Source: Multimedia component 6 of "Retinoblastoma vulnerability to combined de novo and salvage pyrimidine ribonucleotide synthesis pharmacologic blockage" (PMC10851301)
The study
The authors treat cultured human retinoblastoma cell lines with brequinar, an inhibitor of DHODH (an enzyme of de novo pyrimidine ribonucleotide synthesis), and dipyridamole, which blocks nucleoside uptake (the salvage route), alone or together, and test what this does to the cells.

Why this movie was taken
It is the vehicle control. Weri-Rb1 cells, a non-adherent line grown in suspension, were seeded in a 96-well plate and given only DMSO, the solvent of the inhibitors, the next day. Companion movies show the same line with both inhibitors. Phase contrast, IncuCyte S3 in a 37 °C incubator, 20x, single panel; no fluorescence is shown. One image every 4 h for 6 days, the first about 40 min after DMSO addition; printed clock 0d 0h to 6d 0h. Scale bar 200 µm, field 0.88 x 0.65 mm. The black strip on the right and the "clideo.com" mark come from video editing.

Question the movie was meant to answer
How do the shape, number and arrangement of Weri-Rb1 cells behave over six days without inhibitor, as a baseline for the treated cells?

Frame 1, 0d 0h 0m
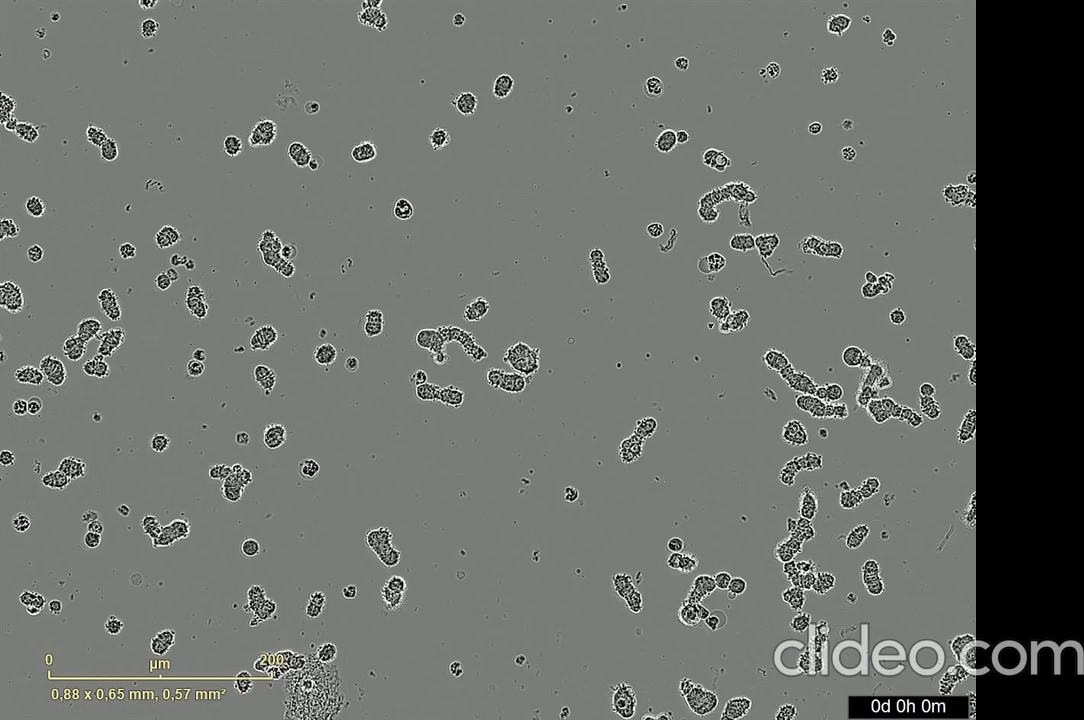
Weri-Rb1 cells come from a human retinoblastoma and, as known from other work, lack functional RB1. RB normally restrains E2F, so without it the cells enter S phase readily and need a steady supply of pyrimidine nucleotides for DNA and RNA. They can make these de novo, through DHODH in the inner mitochondrial membrane, which oxidises dihydroorotate to orotate, or salvage nucleosides through membrane transporters. Brequinar closes the first route and dipyridamole the second; with DMSO alone both stay open, so this culture should show the line's own pace of growth and its own losses.

About 40 minutes after DMSO, the cells lie sparsely on the well floor, having settled rather than spread. They are rounded, roughly 10-15 µm across, and occur singly, in pairs and in short straight or curved chains, which fits cells that stick to one another more than to plastic. The chains may be daughters that stayed attached or clumps that survived seeding; one frame cannot separate these. Many cells have a knobbly surface, probably small blebs or protrusions, while others are smooth. A few carry a clear, swollen blister and lie among small fragments, so some death probably preceded any solvent effect, perhaps from handling.

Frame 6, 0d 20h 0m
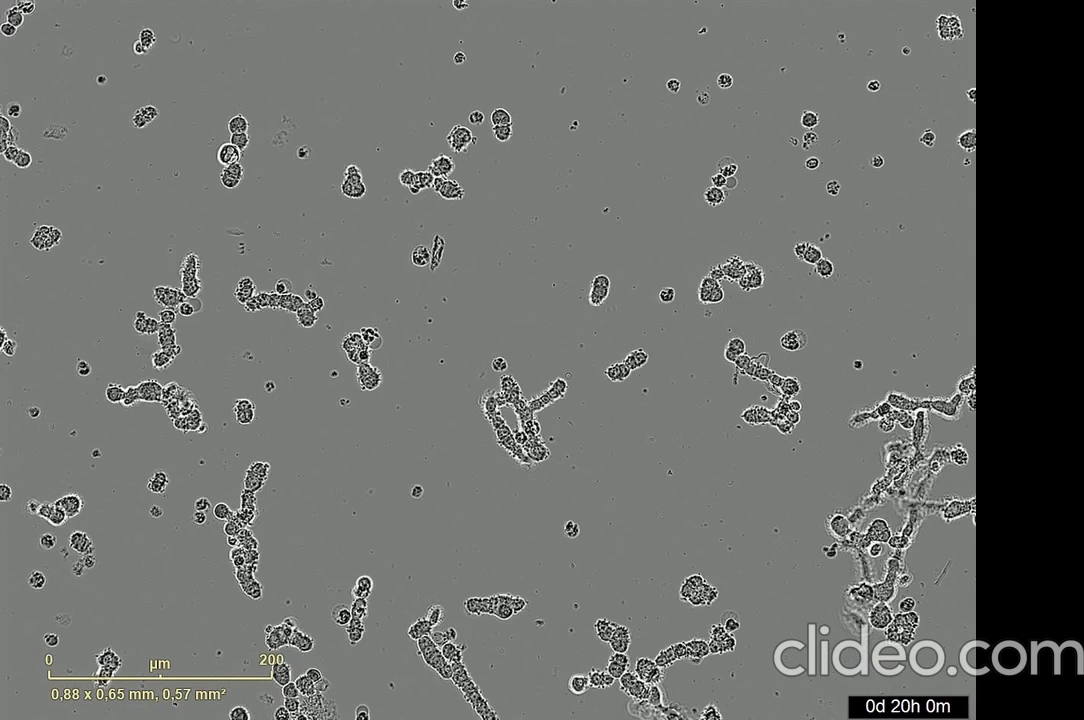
Over the first 20 hours the Weri-Rb1 cells mainly gather: separate cells and short chains meet, stick and join into longer, branched chains, leaving fewer separate units and more bare floor. The largest network grew as neighbouring chains merged over successive hours, and parts of it now blur as they rise above the focal plane, so the cells hold one another better than they hold plastic. Because they are unanchored, fluid movement and plate handling probably bring them together, with cell-cell adhesion molecules such as cadherins possibly keeping the contacts.

The joints are strong but flexible. The central group closed into a ring by 8 h, then opened and refolded while staying together. The groups do not round up into compact balls, which suggests little contractile tightening.

Some division may add cells, but merging and drift across the field edges hide it, and no mitosis can be followed at 4 h intervals. Blistered cells remain few, with no wave of death. Collision thus explains much of the chain lengthening, though not necessarily the original chains.

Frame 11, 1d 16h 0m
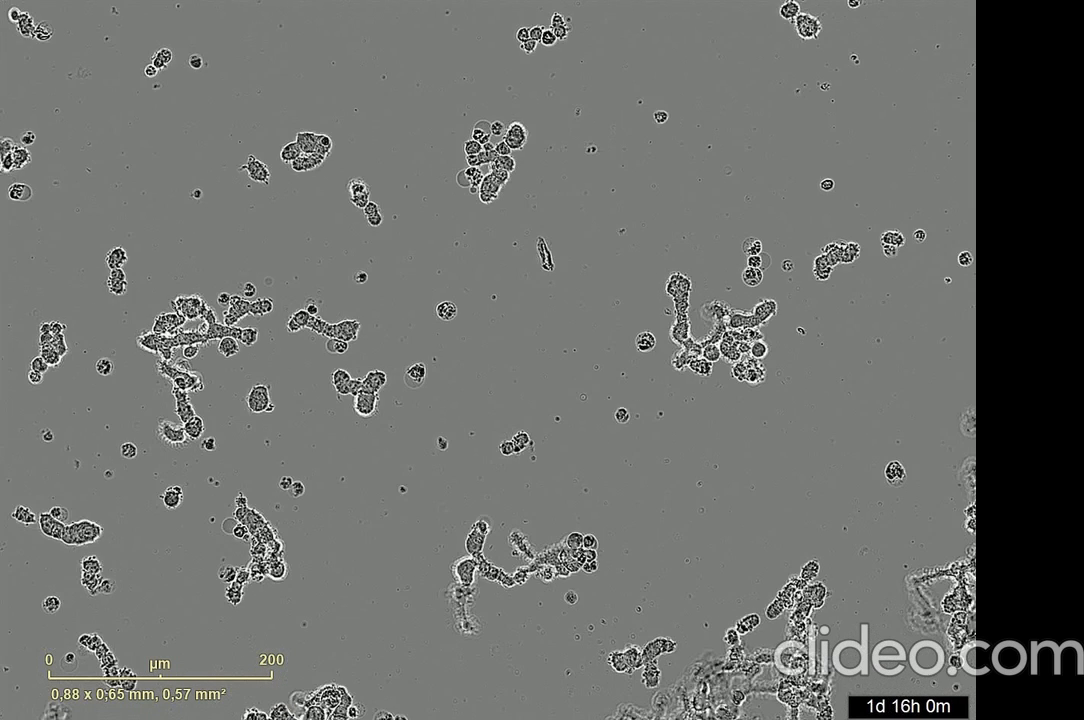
The Weri-Rb1 aggregates are now folding and rearranging more than simply lengthening. Chains double back and stick wherever their arms touch: one long chain beside the open floor is S-shaped at 1d 8h, part of it encloses a ring by 1d 12h, and it is a thicker, branched clump by 1d 16h. Long arms persist and no smooth spheroid forms, so chance contact between flexible chains probably explains this better than strong contractile compaction.

I called the joints strong, but some evidently fail: a large arch seen at 1d 4h lies in separate pieces by 1d 8h, and neighbouring pieces are joined again by 1d 16h. Adhesion is thus reversible at the scale of whole groups.

The largest network has mostly drifted past the field edge, so the emptier floor there is not cell loss. Growth remains plausible in thickening groups but unmeasurable, given merging and drift. Clear blisters persist on a few cells, without widespread fragmentation, so any death remains scattered under DMSO.

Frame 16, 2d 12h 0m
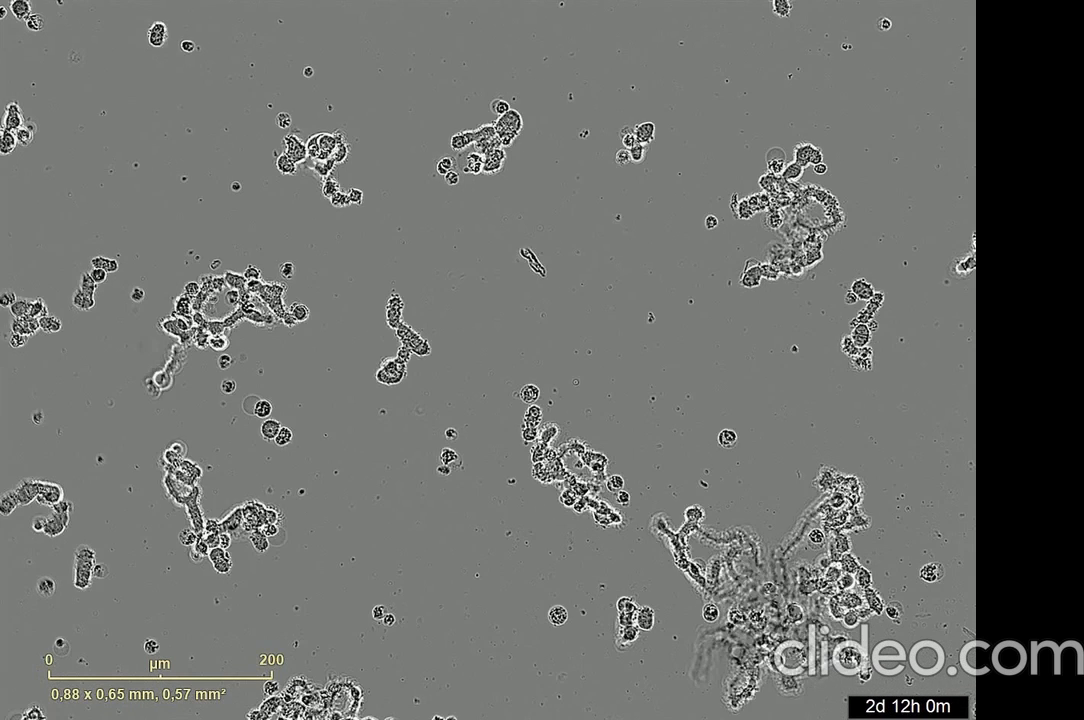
The Weri-Rb1 cells keep exchanging partners as their aggregates become more three-dimensional. The network that was only partly in view at the lower edge comes well into the field, and by 2d 12h its core and several arms lie out of focus while other chains stay sharp. The imaged site shifts by about 45 µm at 2d 0h and back by 2d 12h, so the net advance is mostly real movement. Its visible bulk still reflects entry and stacking and cannot be read as growth.

Joints still make and break within hours: two groups on the sparser side form one long strand by 2d 4h, hold at 2d 8h, and are separate by 2d 12h, one now a ring. The network opposite bunches up at 2d 0h, then opens into flat, zigzag arms by 2d 4h. This reversal argues against steady contractile compaction; passive folding in moving fluid would fit, but active cell movement is not excluded.

Two isolated cells on open floor, one mid-field and one nearer the large network, stay single from 2d 0h to 2d 12h, each drifting by tens of micrometres between some frames. Twelve hours without division says little about the population. Blistered cells remain scattered, without widespread breakdown.

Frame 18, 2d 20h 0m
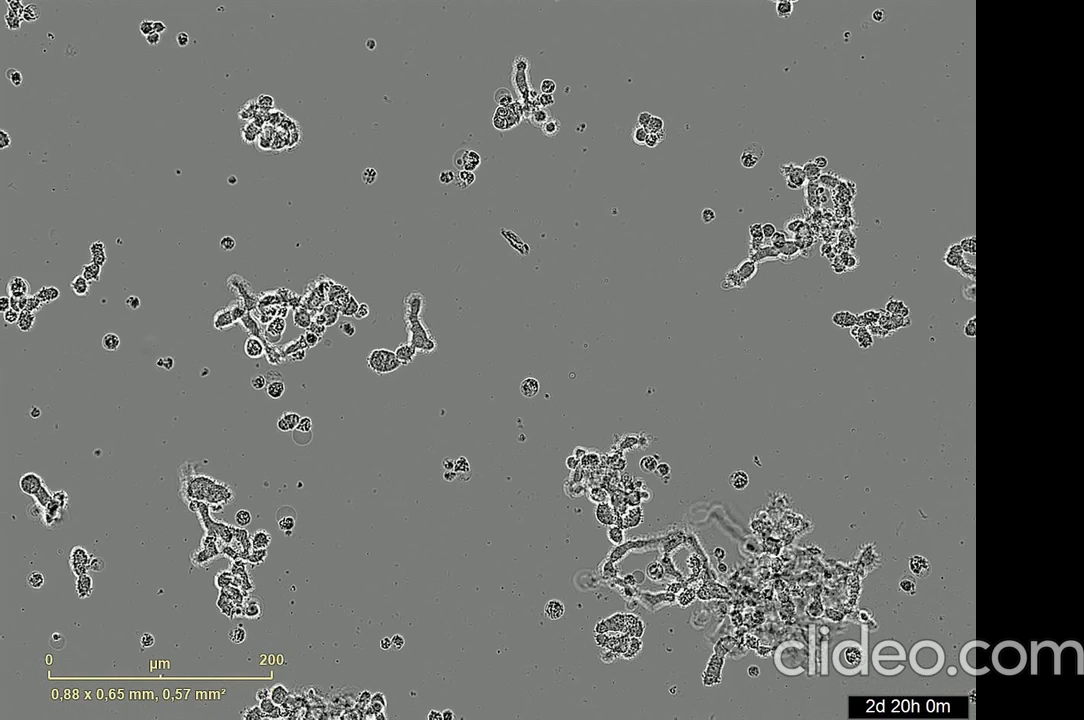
The Weri-Rb1 aggregates are still growing by capture, and some are now also condensing. By 2d 16h the ring-bearing chain from mid-field has unfolded and joined an arm of the large network through a narrow neck. At 2d 20h the neck still holds and the captured chain has bunched into a thick clump. The mid-field isolated cell, which lay at that chain's far end, stays behind, single, so the contact there was weak or never formed. The network's spread arms fold into a denser mat, partly just by settling nearer focus, so its bulk still does not measure division.

A small branched group near the top draws in its tail by 2d 16h and is a rounded clump by 2d 20h. This qualifies my earlier view that groups do not round up: small ones can, perhaps as cells maximise mutual contact, though passive folding would look similar.

The other isolated cell, nearer the large network, also remains single. Blistered cells are still scattered, with no spreading death under DMSO.

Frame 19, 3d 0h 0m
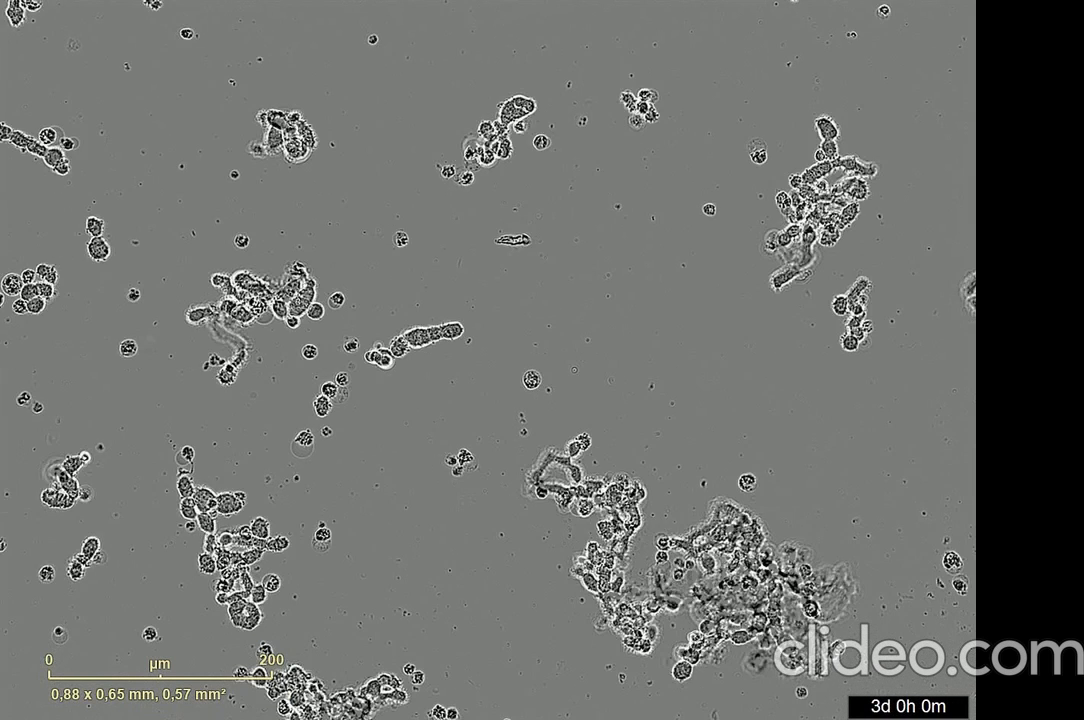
The Weri-Rb1 aggregates are loosening and refolding again while continuing to capture neighbours. The clump on the large network unfolds into a jagged arm ending in a loop, and the wide ring below it is gone as a distinct frame. The compact group beside that ring is no longer separate; the arm now runs through its place, so it has probably been joined, although overlap could look the same. Near the top, two neighbouring groups have become one chain.

The rounded clumps do not hold their shape: the two small ones near the top are more open, and the mid-field ring has become a bunched group with a dangling, defocused tail. This weakens my suggestion that small groups round up to maximise contact; reversible folding of flexible chains fits better.

The lower-edge aggregate shows more of itself, but drift into view can explain that, so proliferation remains unmeasured. Both isolated cells are still single, and blistered cells remain scattered.

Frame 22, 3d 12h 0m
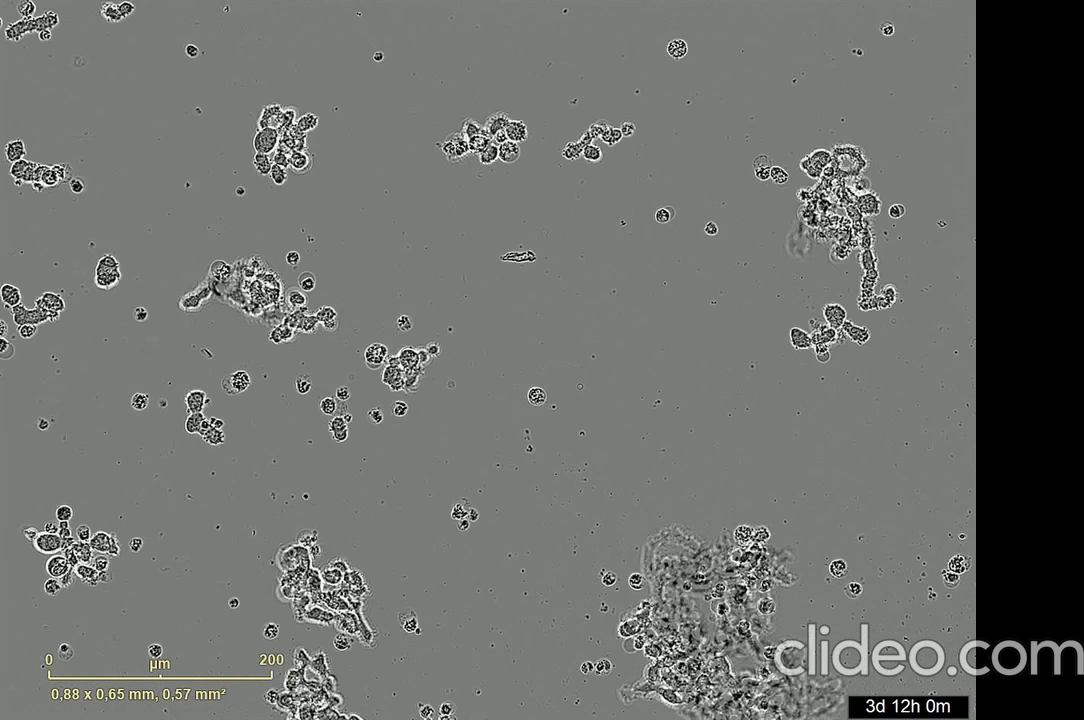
The Weri-Rb1 aggregates keep consolidating by folding onto themselves. The large network's jagged arm swings back against the core by 3d 4h, enclosing a gap, and is lost in one broad mass by 3d 8h. Arm and core moved together, which supports real attachment over the simple overlap I left open. By 3d 12h part of this mass is out of focus and much has slid past the lower edge, so its smaller visible area is not loss.

The long chain toward the opposite side closes into a ring, then bunches up, and the straight mid-field chain becomes a clump. Others do the reverse: a small clump near the top opens into a chain, and the aggregate beyond it extends a long arm. Folding thus remains reversible.

Beside that aggregate an isolated cell with a large, clear blister gains a neighbour by 3d 8h. It keeps its own size and blister, and the newcomer is about as large with a small blister of its own, so arrival is much likelier than division. The mid-field isolated cell keeps its place and stays single; the other apparently drifts about 90 µm along the floor. Blistering remains scattered under DMSO.

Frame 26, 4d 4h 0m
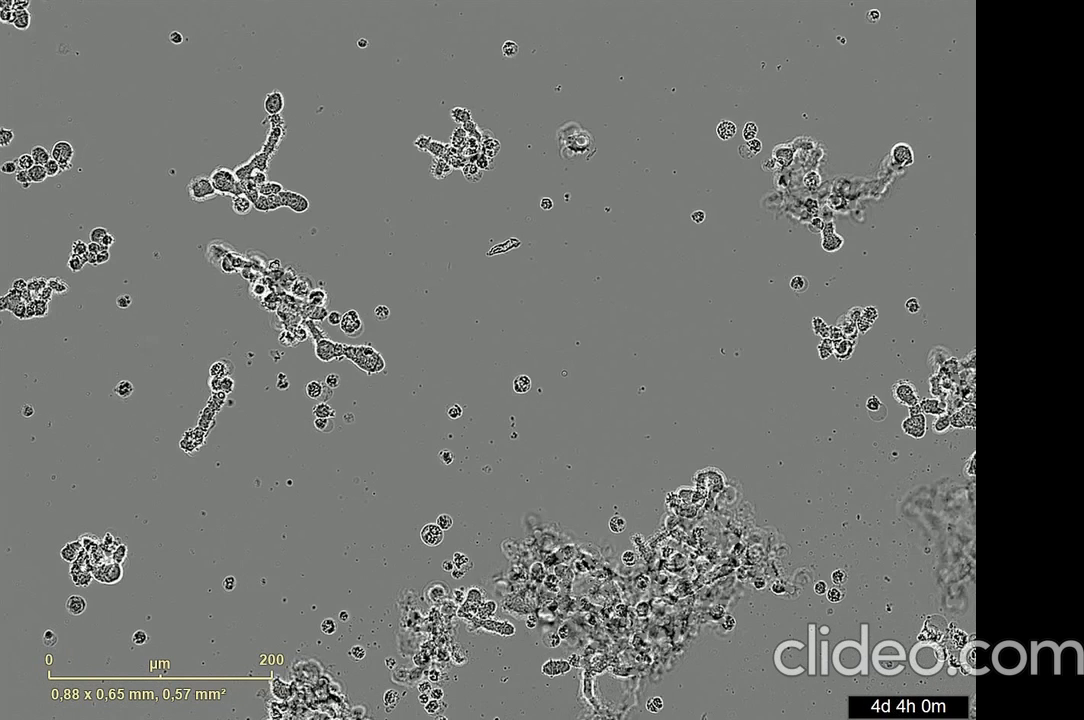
The Weri-Rb1 aggregates are still trading members, and the balance favours larger groups. The two clusters on the upper sparser side touch end to end by 3d 20h, part by 4d 0h, and the upper one then opens into three arms. The lower one gains a thick arm by 4d 4h, where a separate clump lay beside it. A chain near the lower edge drifts up to the large mass and appears to bridge to it at 4d 0h, but a narrow gap seems to return by 4d 4h, so contact does not ensure lasting adhesion.

The mass broadens while different parts go in and out of focus, as if a multilayered sheet were tilting. Another large aggregate drifts in at the opposite edge, so proliferation remains unmeasured. A short chain near the top blurs abruptly, probably tipping upright, which supports tumbling.

One cell keeps a large, clear blister from 3d 16h to 4d 4h without disintegrating. It is probably injured, but damage stays scattered under DMSO.

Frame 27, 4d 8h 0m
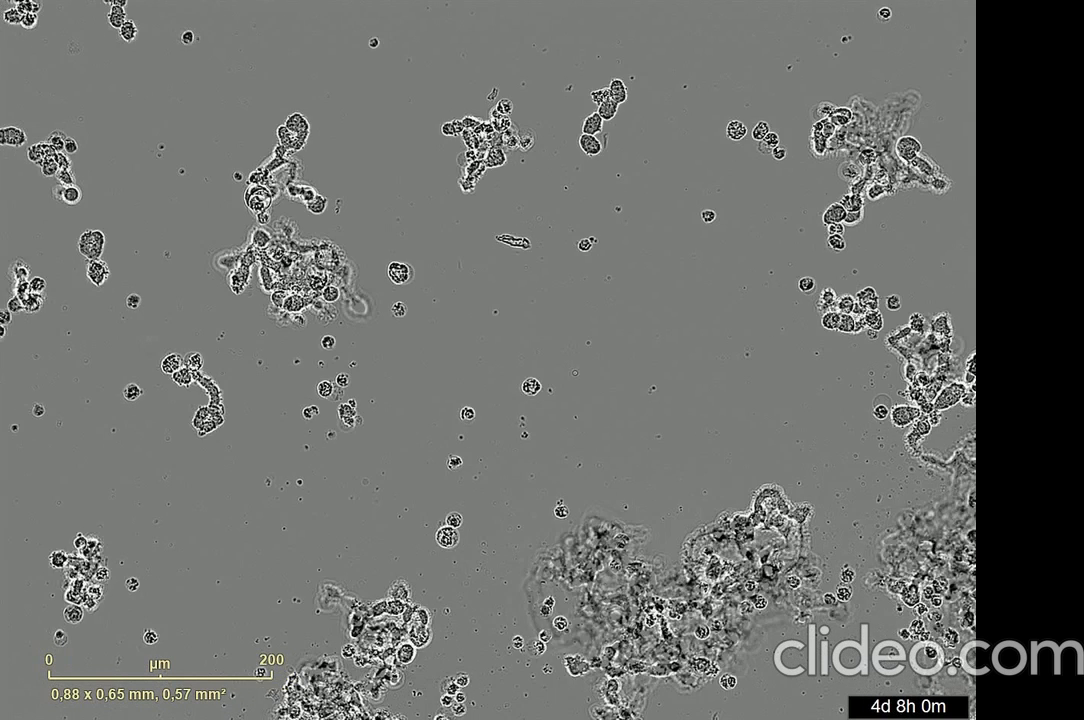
The Weri-Rb1 aggregates are regrouping again, with one apparent new link and one clear separation. A thin strand now runs from the edge aggregate beside the blistered cell to the larger mass below it. Because both have slid into view, they may already have been joined outside the field. The chain that had seemed to bridge to the large lower mass now lies clear of it, against the neighbouring aggregate, so that contact was weak or only apparent.

The short chain that blurred near the top has probably reappeared as a flat, sharp row of cells, which strengthens the tumbling explanation. Arms of the two upper clusters fold in, and the lower cluster becomes a broad mat, while the large mass opens a hollow beneath its arch.

The blistered cell is still whole, but its blister has swung to another side, so the cell probably rolled without bursting; whether its membrane still excludes the medium is not shown. The lone cell remains single, and no spreading death appears under DMSO.

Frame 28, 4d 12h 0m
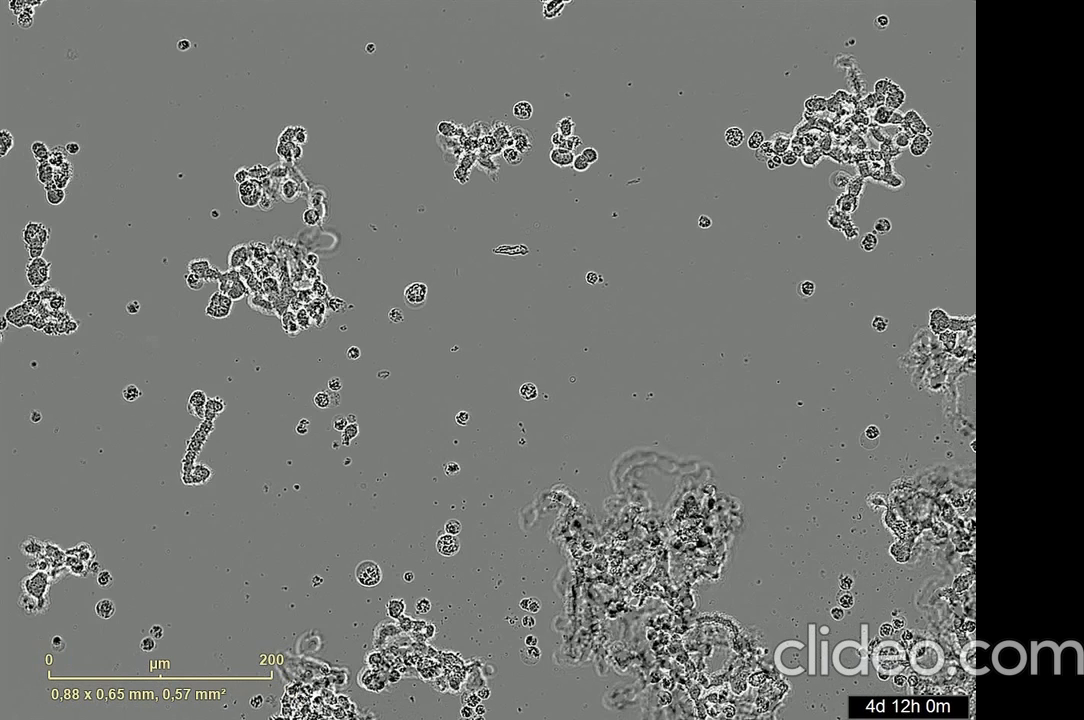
The Weri-Rb1 aggregates keep moving as cohesive, flexible units. The large mass draws away from its neighbour and refolds. Its sharp arch has gone, and a defocused loop of cells now stands above its upper edge, so this arm has probably lifted off the floor. Three cells beside it stay almost in place on newly open floor, so proximity had not bound them.

Capture also continues. The aggregate at the upper right settles into a sharper mat that spreads over its neighbours, so a short row of cells now touches it. That row includes the cell that has carried a large blister since 2d 16h, so injured-looking cells can be taken into contact too. A large single cell next to the row stays out. On the sparser side, a two-part clump has moved about 50 µm to touch the group at the edge. A compact group of about eight cells has left its place; drift or capture could explain this. The ring-topped chain straightens.

The other blistered cell, near the edge, remains whole, its blister now on the opposite side, which fits rolling. The lone cell has not divided, and damage remains scattered.

